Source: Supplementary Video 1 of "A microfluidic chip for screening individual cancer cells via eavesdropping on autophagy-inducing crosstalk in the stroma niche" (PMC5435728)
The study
The authors build a chip with a porous PDMS membrane. Mouse embryonic fibroblasts grow on its underside, and single MDA-MB-231 human breast cancer cells can be trapped in its 30 µm holes. They ask whether and how a single tumor cell affects autophagy in nearby fibroblasts.

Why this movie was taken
It compares live fibroblasts in two settings side by side. Left panel, labelled "Empty Hole": no tumor cell trapped. Right panel, labelled "Single Cancer Trapped Hole": one tumor cell in the hole. Fibroblasts express GFP-LC3 (green), a marker that is diffuse in the cell and forms dots when recruited to autophagic vesicles. Tumor cells express a red fluorescent protein. Grey appears to be transmitted light. Confocal, 40x objective, 37 °C; the printed clock runs from 1 h to 6 h, with images every 30 min according to the legend. Scale bar 50 µm.

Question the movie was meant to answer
Does the GFP-LC3 signal in fibroblasts change over these hours, and does it differ between the two panels?

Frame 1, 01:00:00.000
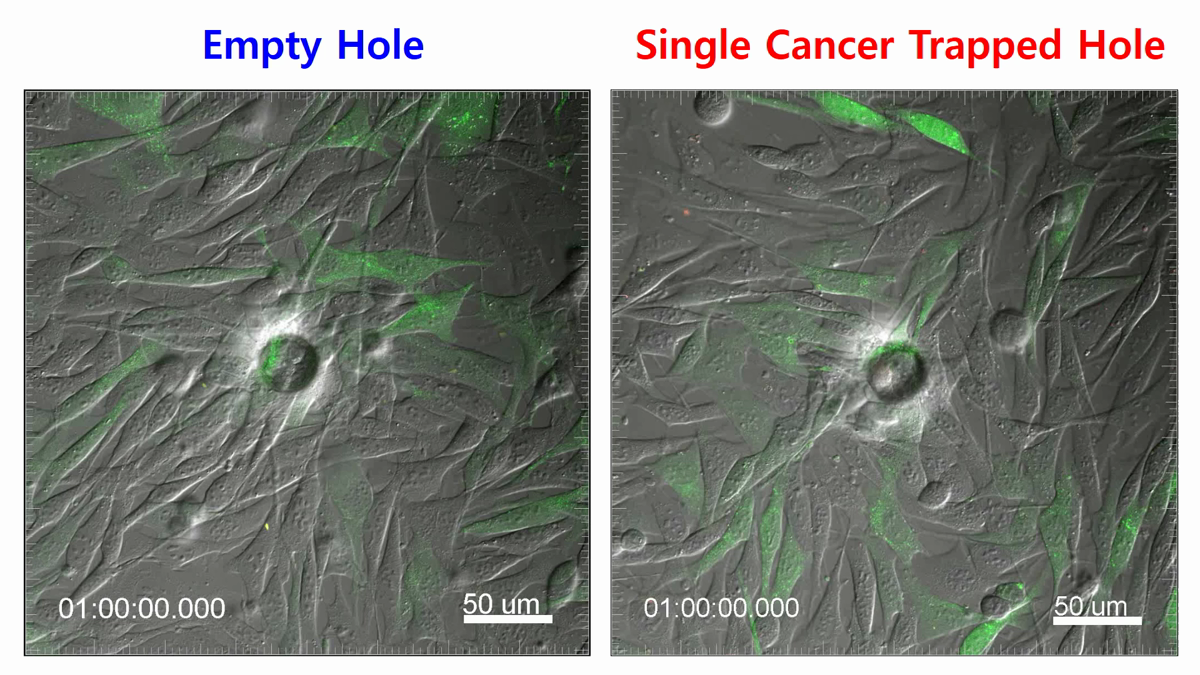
Mouse fibroblasts carpet the underside of a porous membrane, and the experiment asks whether one breast cancer cell held in a 30 µm hole alters their autophagy through secreted factors, contact or both. In autophagy generally, cytosolic LC3 is coupled to lipid on forming autophagosomes, turning diffuse signal into dots; fusion with lysosomes then quenches and degrades much of the GFP. Dot number therefore reflects formation minus clearance, while overall brightness also depends on how much reporter each cell makes.

At 1 h, both layers are dense and mostly well spread, with elongated, overlapping fibroblasts and a few rounded cells that could be dividing, detaching or loosely attached. Only some fibroblasts show clear GFP-LC3, at very different levels, probably because reporter expression is uneven. Their signal is mostly diffuse with fine dots, in both settings, which fits basal autophagy. The brightest cells, two spindle-shaped fibroblasts far from the trapped tumor cell, show that brightness does not yet track proximity to it. GFP-LC3 also lines part of each hole, perhaps from fibroblasts reaching its edge. The trapped cell's red reporter is barely evident, so its identity rests mainly on the label. Without an earlier frame, any response in the first hour is unknown.

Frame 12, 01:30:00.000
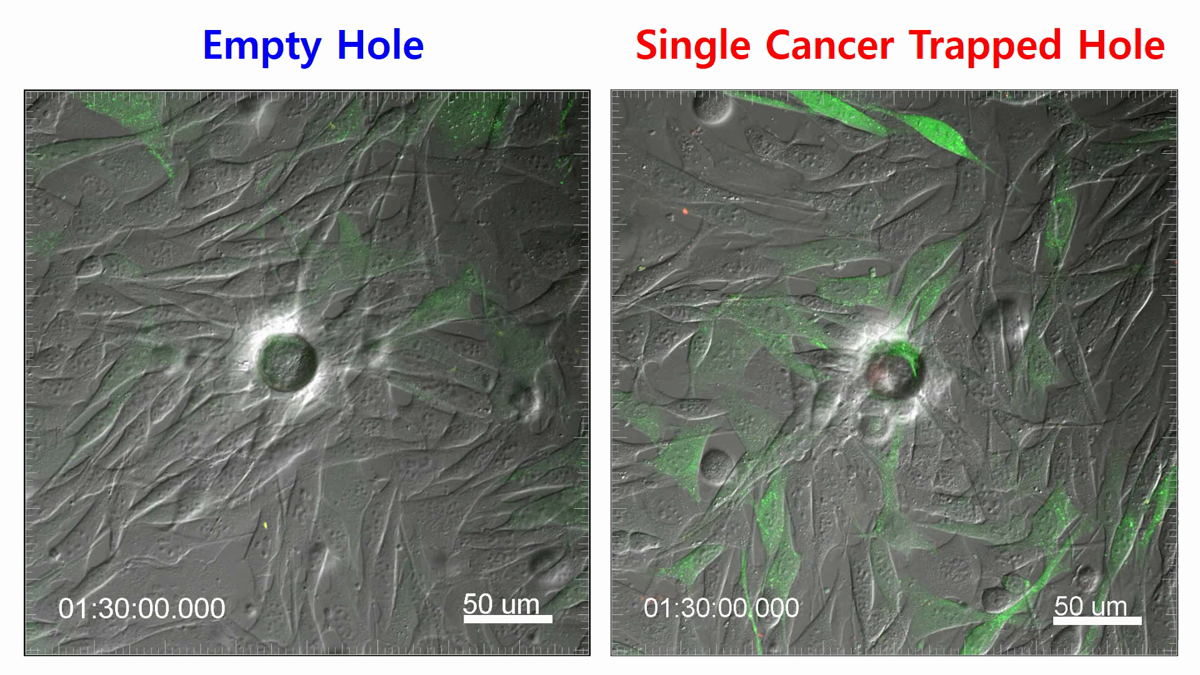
The two fibroblast layers begin to diverge in GFP-LC3. Beside the empty hole, most labelled fibroblasts dim: the area carrying clear signal within about 55 µm of the hole falls from roughly 15% to 2%, and the bright lining at its edge nearly vanishes, while two distant cells still hold distinct dots. Diffuse signal and dots fade together within 30 min, which argues against simple autophagosome clearance. A fixed fluorescent speck in the same layer loses less than a tenth of its brightness, so weaker excitation is unlikely; a small focus shift is at least as likely as a biological loss, because fine cell detail softens too.

Around the trapped cell, fibroblasts keep or gain signal, and fine dots become clearer beside the hole and, more strongly, far from it. This layer also comes into slightly sharper focus, which could reveal dots already present, and the change is not confined to the tumor cell's neighbours. The two brightest, distant spindle cells stay bright. The tumor cell's red reporter is now visible inside the hole, supporting its identity, beside a bright GFP-LC3 strand that may be a fibroblast process reaching in. Fibroblasts in both layers change shape and position, so they remain motile.

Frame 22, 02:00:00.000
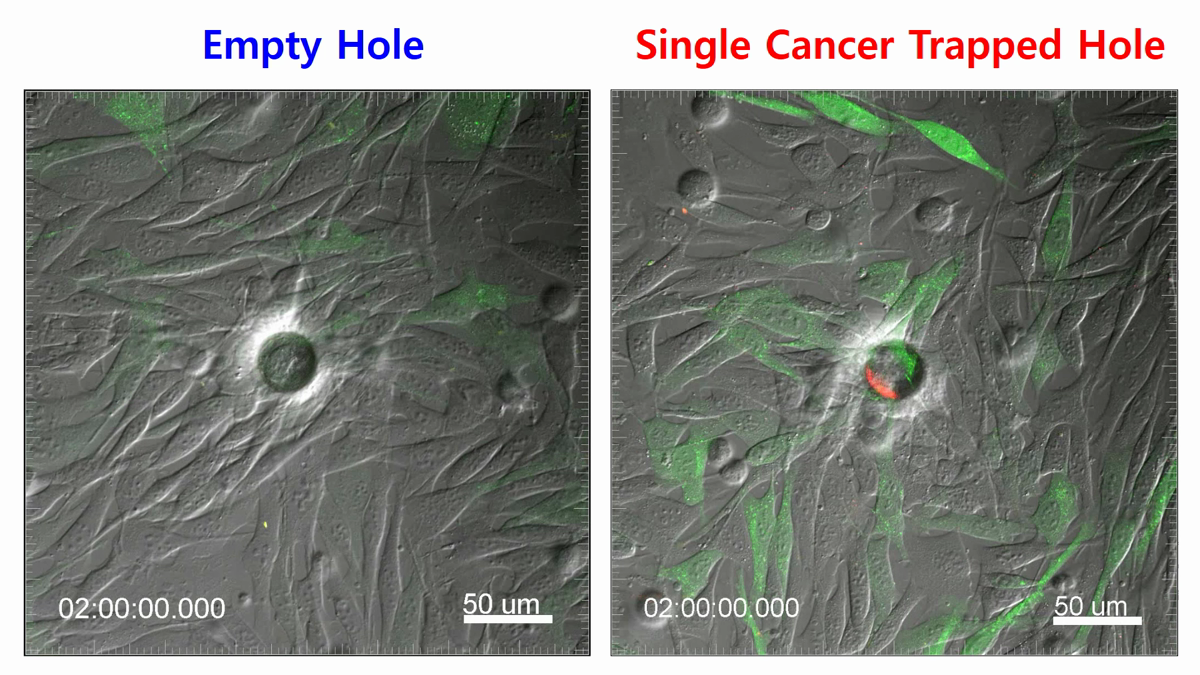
The tumor cell now seems to lie against the hole wall: its red reporter has gone from faint to a bright crescent in 30 min. New reporter synthesis would rarely produce such a jump, so the cell has more likely moved into the focal plane or begun spreading along the wall. The GFP-LC3 structure opposite has broadened from a strand into a patch, consistent with a fibroblast reaching into the hole, though contact between the two cells is not resolved.

Fibroblasts just above the trapped cell keep their diffuse GFP-LC3, and one beside the hole shows somewhat clearer dots, a hint of more autophagosomes or slower clearance. Distant fibroblasts stay bright too, so a local effect remains unproven. Around the empty hole, signal stays low and the earlier steep fading has slowed, which fits steady bleaching less well than a focus shift.

Several fibroblasts have newly rounded up in the occupied layer, but about 90 to 150 µm from the tumor cell rather than beside it; on its other side, one previously single round cell is now a pair, probably a division.

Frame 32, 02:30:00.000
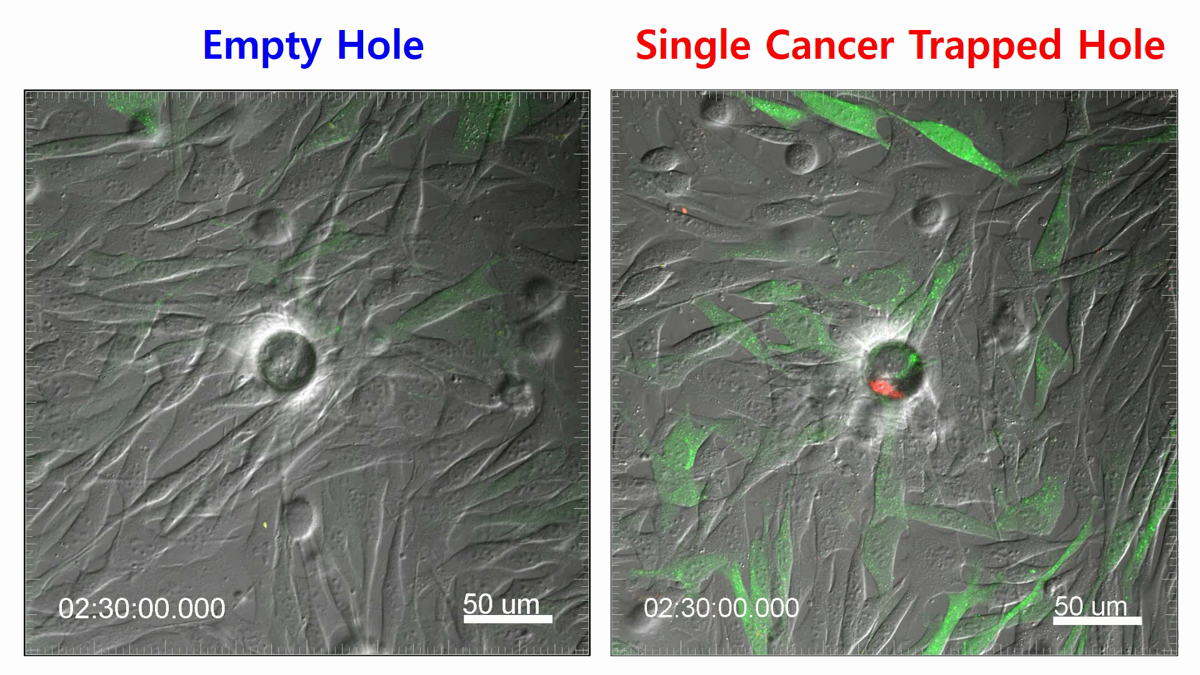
Fibroblasts beside the trapped cell now show GFP-LC3 more often as distinct dots: the cell running up from the hole and those on its other flank carry clearer dots over a modest diffuse signal. This fits more autophagosomes or slower clearance, but the first cell has also narrowed, which would thicken it and crowd its vesicles together. A fibroblast farther from the hole is similarly dotted, so proximity still does not explain the pattern. Around the empty hole, labelled cells remain dim, though a distant one keeps its dots.

Inside the occupied hole, the tumor cell's crescent has become a more compact mass, and the GFP-LC3 patch opposite has shrunk to a strand with one bright spot. Both cells are probably shifting shape or depth; contact remains unresolved.

The round pair near the trapped cell is gone, probably respread daughters. Near the empty hole, new round cells appear and one single becomes a pair, so rounding looks like ordinary division in both layers rather than a tumor-cell effect.

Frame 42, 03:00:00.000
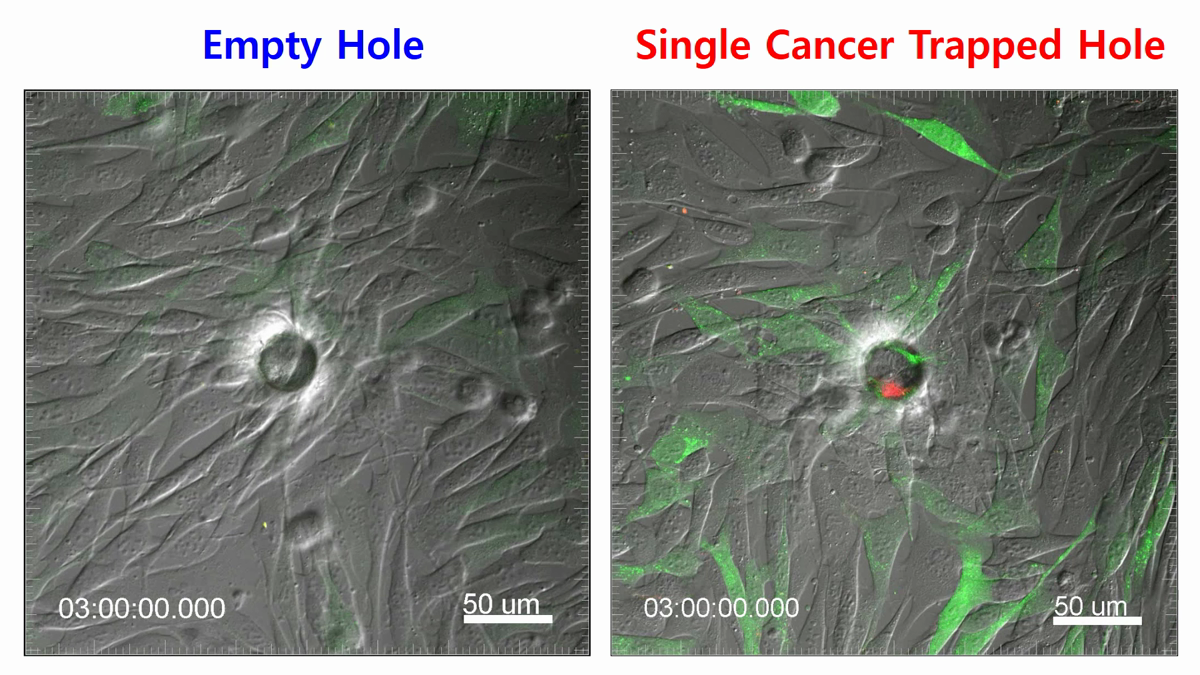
Fibroblasts next to the trapped cell keep a dotted GFP-LC3 pattern without a clear overall rise, so autophagosome number there is probably holding or rising slightly. Those on the hole's flank have spread and carry scattered dots over a weak diffuse signal; the cell running up from the hole has narrowed further and stays dotted. The distant spindle cells remain bright and mostly diffuse, although one has shortened, which fits high reporter expression rather than strong autophagy. Around the empty hole, the labelled cells stay dim, with one flank cell fading a little more.

Inside the occupied hole, the tumor cell has drawn into a compact wedge. The GFP-LC3 strand opposite has lengthened along the wall, and a faint speckled rim now flanks the tumor cell, perhaps from fibroblast processes; contact is still unresolved.

Two single round cells above the occupied hole are now pairs, almost certainly divisions. Another beside it has become a small cluster, which could be division or blebbing death.

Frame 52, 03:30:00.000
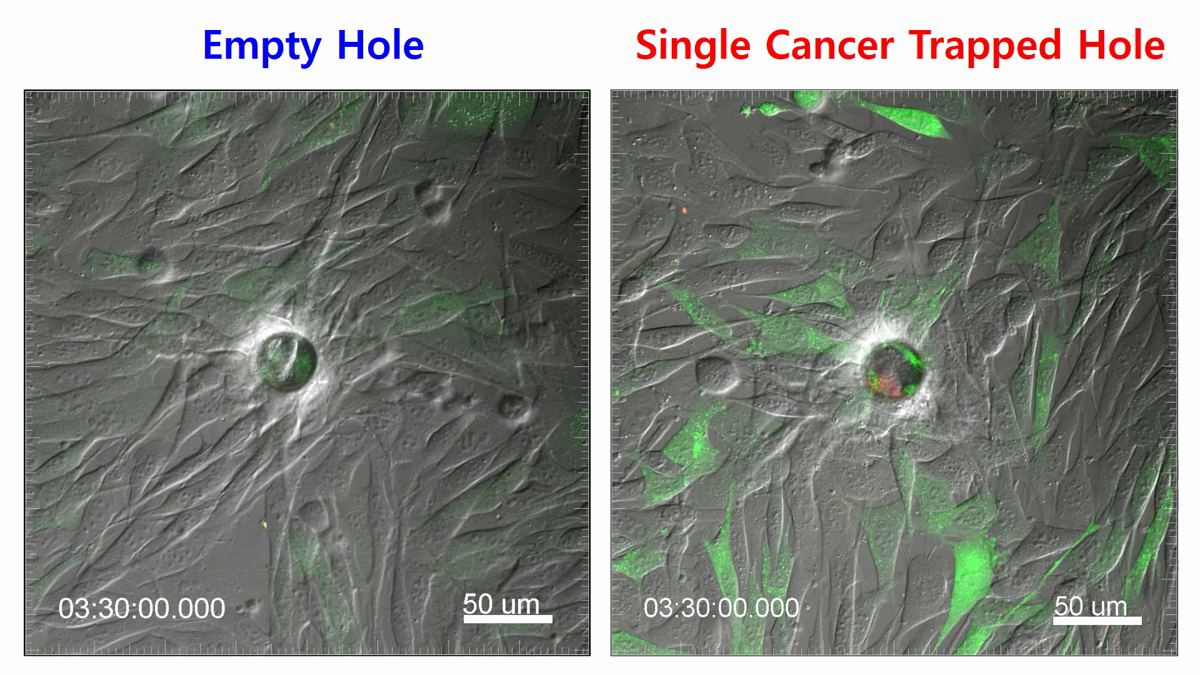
A fibroblast probably moves into the empty hole: a curved cell edge crosses its mouth, and GFP-LC3 reappears inside, from no clear signal to patches covering over 100 µm². The layer around it stays close to its low point, with only slight brightening and a few clearer dots in distant cells, so the change is mainly local and fits cell movement or focus better than new reporter synthesis.

Next to the trapped cell, the fibroblast running up from the hole has spread again and lost some of its dotted look, supporting the idea that narrowing had crowded its vesicles, although its dimmer signal could also hide them. The flank cells keep about as many dots over a brighter diffuse signal, so autophagosome number there is probably holding. Farther away, one fibroblast's bright GFP-LC3 cluster now lies centrally, possibly vesicles gathering near its nucleus. At the far edge of the layer, a bright spindle cell has withdrawn and left bright rounded fragments, perhaps a torn tail or debris from a dying cell.

The tumor cell's reporter is dimmer and more spread out, fitting reshaping or a depth change. GFP-LC3 patches now flank it, probably fibroblast processes; contact remains unproven.

Of the two round pairs above the occupied hole, one has respread as flattened cells and the other is only partly flattened. The ambiguous cluster has become two flattening bodies side by side, favouring division over death.

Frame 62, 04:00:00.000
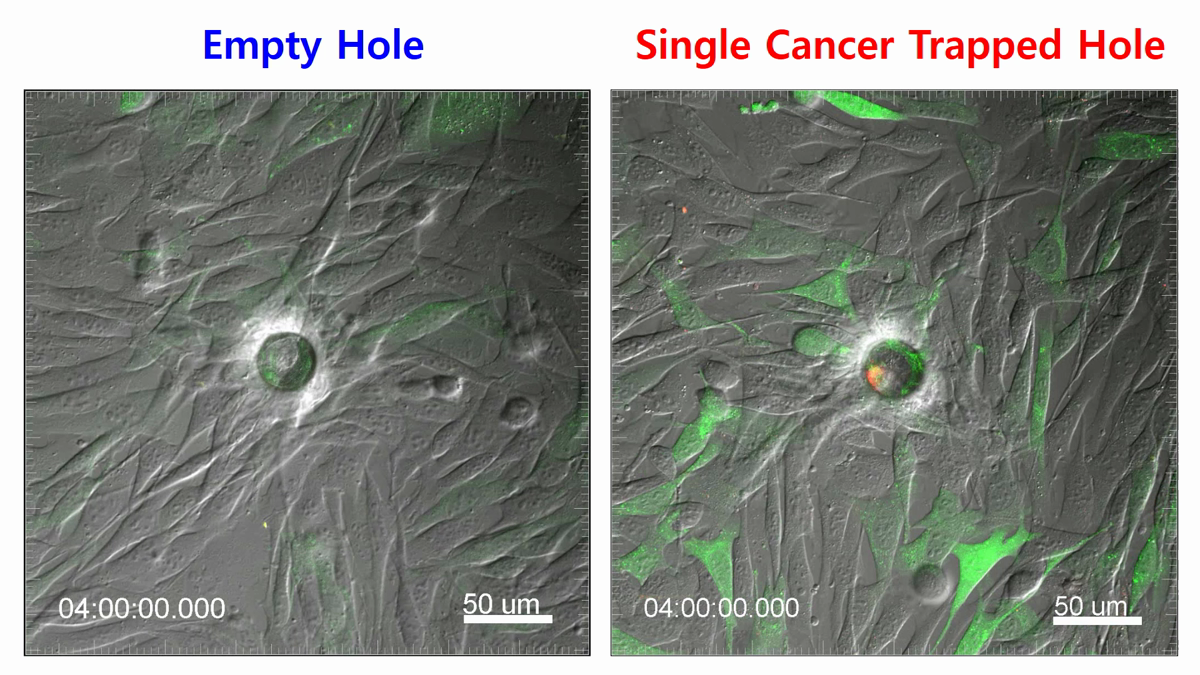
Fibroblasts beside the trapped cell mainly change shape, with no general gain in GFP-LC3 dots. The one spread on the hole's flank has contracted into a pear, its signal now mostly even with a bright tip at the rim, and dots on that flank fall by about half. It may be entering division, when autophagosome formation is known to be repressed (PMC7138195), or just losing adhesion; thickening also raises diffuse brightness and can hide dots. Its neighbour has become compact too, keeping fine dots. Farther away, the fibroblast with the central cluster has contracted and stays bright.

The tumor cell's reporter is concentrated again in a compact mass that has shifted about 10 µm along the wall, so the cell is probably moving or redistributing its body within the hole. It now partly overlaps GFP-LC3: a fibroblast process may lie over or under it, but signal stacked in depth or leaking between channels could look the same. Opposite, GFP-LC3 forms a broader speckled rim.

Around the empty hole, labelled cells keep their previous low signal, and GFP-LC3 remains inside the hole over a similar area, as expected if a fibroblast has stayed there. Round cells are present in both layers, consistent with continuing division.

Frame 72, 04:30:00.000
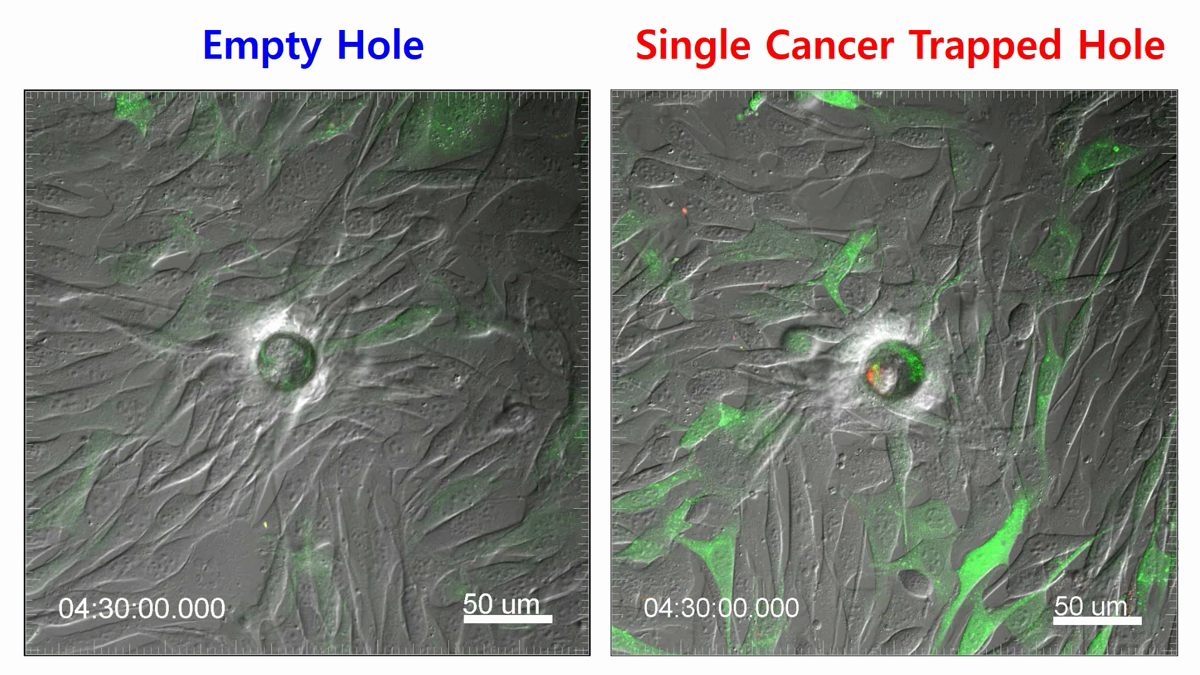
Fibroblasts beside the trapped cell are still remodelling their shape, and GFP-LC3 close to the hole declines as they round, thin or move off. The pear-shaped flank cell has shrunk to a smaller, dimmer rounded body and lost its bright tip at the rim; no division is visible, so partial detachment or a move out of focus remains possible. Its neighbour has elongated and brightened with dots still visible, probably because it is thicker, while the cell running up from the hole has thinned and faded. These opposite changes argue against a uniform signal from the tumor cell over this interval.

Inside the hole, the tumor cell's reporter occupies a smaller area against the wall and overlaps GFP-LC3 less. Opposite, GFP-LC3 is concentrated into bright clumps, either clustered vesicles or a folded fibroblast process.

In the empty-hole layer, distant fibroblasts begin to brighten and show more dots, so dots also occur without a tumor cell; fine cell detail sharpens at the same time, so focus may contribute. Cells beside the hole stay dim. A round pair there is gone, probably respread daughters.

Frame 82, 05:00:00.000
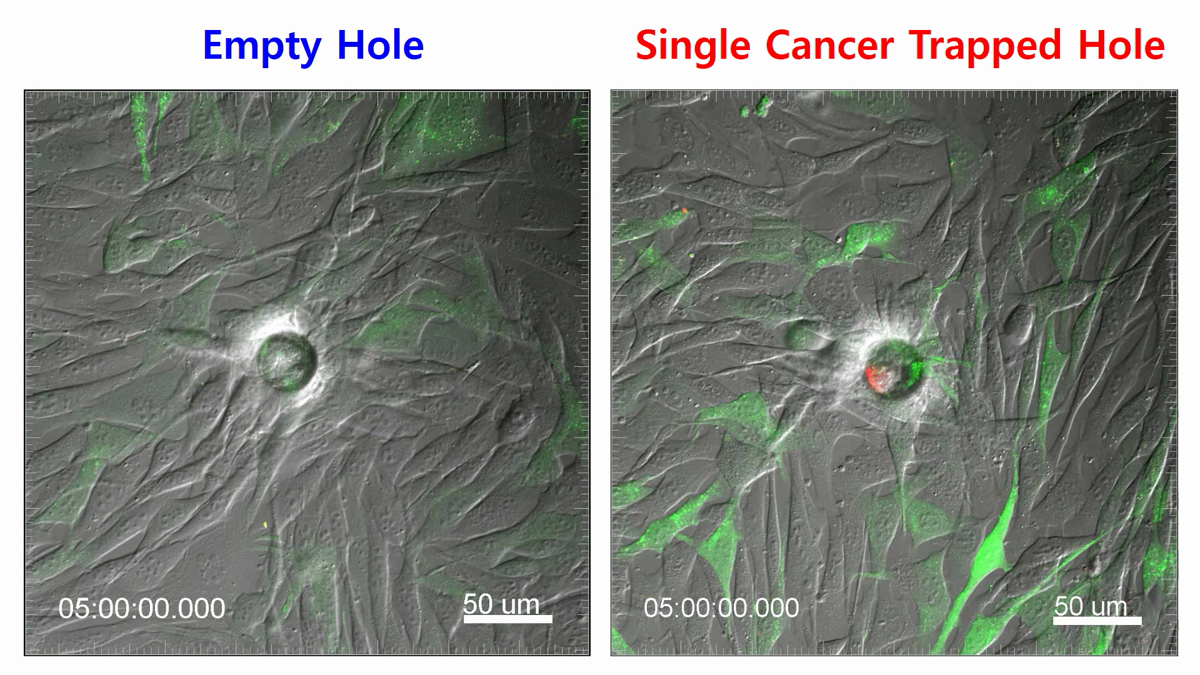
A GFP-LC3-positive cell at the occupied hole now sends several thin, branched processes over the rim onto the surrounding membrane, continuous with the bright clumps inside. This strengthens the view that those clumps belong to a fibroblast spanning the hole edge, probably crawling in or out; one pair of frames cannot say which. The tumor cell's reporter has broadened along the opposite wall and lost most of its overlap with GFP-LC3, so the earlier overlap was probably stacking in depth. A gap still separates the two signals in this plane.

Nearby fibroblasts keep reshaping without a shared gain in dots. The one below and to the side of the hole has spread into a broad, dimmer sheet, as expected when a cell thins, while the one above has become compact and stays bright. A distant bright spindle cell has narrowed and remains diffuse.

Around the empty hole, labelled cells also spread and stay dim; the distant dotted cell keeps its dots.

